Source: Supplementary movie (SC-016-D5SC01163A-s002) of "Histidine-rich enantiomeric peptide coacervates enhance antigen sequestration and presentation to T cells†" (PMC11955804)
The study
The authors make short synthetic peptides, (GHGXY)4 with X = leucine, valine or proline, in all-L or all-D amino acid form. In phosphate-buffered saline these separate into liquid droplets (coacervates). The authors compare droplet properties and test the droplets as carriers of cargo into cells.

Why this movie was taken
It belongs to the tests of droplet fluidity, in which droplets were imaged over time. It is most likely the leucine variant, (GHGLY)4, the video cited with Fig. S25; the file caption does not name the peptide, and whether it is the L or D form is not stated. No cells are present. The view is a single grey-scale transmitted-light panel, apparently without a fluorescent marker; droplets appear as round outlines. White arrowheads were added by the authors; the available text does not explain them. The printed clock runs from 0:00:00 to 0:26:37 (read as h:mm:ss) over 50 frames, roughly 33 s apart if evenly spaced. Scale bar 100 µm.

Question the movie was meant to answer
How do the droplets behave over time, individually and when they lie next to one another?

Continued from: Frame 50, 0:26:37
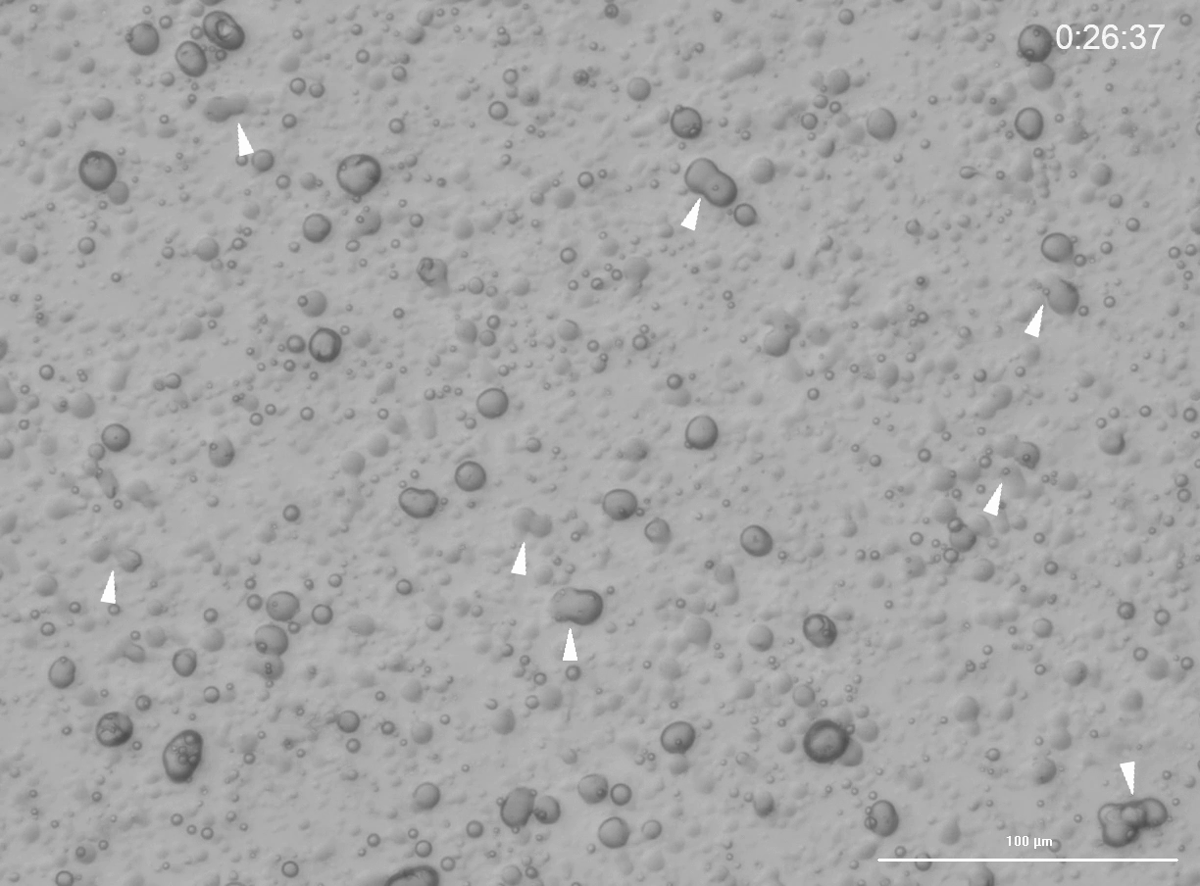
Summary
The peptide has separated into dense liquid droplets in dilute saline. Interfacial tension drives rounding and merging; viscosity, the film between droplets and floor adhesion probably oppose it. At 0:00 droplets lie fixed on the chamber floor, and several arrowed neighbours touch but stay distinct. Through 7:36 most dividing outlines persist, though the lower-centre one is already fading, while small settled droplets lose edge contrast and widen slightly, most likely as peptide wets the floor. The lower-centre pair joins by about 8:41; its waist then widens from about 8 to about 11 µm by 26:37, yet it stays elongated. The upper-central pair loses its dividing line between about 9:14 and 13:35 and remains two-lobed. The upper right-hand droplet opens into its neighbour by about 9:46 and ends pear-shaped. Other droplets keep settling from above; several that land on older ones most likely slide off and sit beside them, some staying separate, and one blends in about five to six minutes.

Two irregular bodies also relax. The branched cluster shortens from about 27 to about 24 µm into a compact group of rounded lobes, and the irregular body at upper left becomes smoother and rounder. Both weaken the case for complete gelation there.

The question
The movie answers partly. Individually, droplets stay in place, and most small ones fade and widen by roughly 15% over the movie, probably by spreading, while large ones stay crisper. Adjacent droplets behave variably: they may keep their outlines for many minutes, join slowly or blend while flattening. The lower-centre pair shows delayed joining and slow neck filling best (7:36 against 11:24 and 26:37), the upper-central pair a later joining (7:36 against 15:12), and the small central pair a slow widening of the waist with two lobes left at 26:37. This supports slow liquid behaviour in many droplets. It does not show that every blended outline is true fusion, separate viscosity from adhesion or give peptide mobility inside droplets. The uncertain peptide identity also prevents comparison between variants.

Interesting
1. Small droplets fade before large ones: among those crisp at 3:48, the smallest lost about half their edge contrast by 11:24, the largest about a seventh. The lower-centre pair ends with one faint and one crisp lobe although the two have joined. Wetting may depend on droplet size, age or floor chemistry. I am confident of the pattern, less of the cause. Confocal side views on coated and uncoated glass would test this.

2. Some large bodies contain rounded internal outlines; the large oval droplet at lower left gains several during the movie, starting near 7:36. They resemble the small settled droplets around them, at least one follows a dark blur, and they stay fixed without merging, so small droplets resting on top look more likely than dilute-phase vacuoles, though vacuoles would matter for cargo loading and are not excluded. Labelled peptide plus a soluble dye, imaged in confocal stacks, would distinguish them.

3. Contact times before joining vary widely, and no clear rapid absorption from above was seen, so film drainage, surface charge or a thin aged skin may gate fusion. Confidence is moderate for the variability, low for the mechanism. Bringing suspended droplets together with optical tweezers while varying age, salt and pH would measure the delay without floor adhesion; FRAP would test internal mobility.

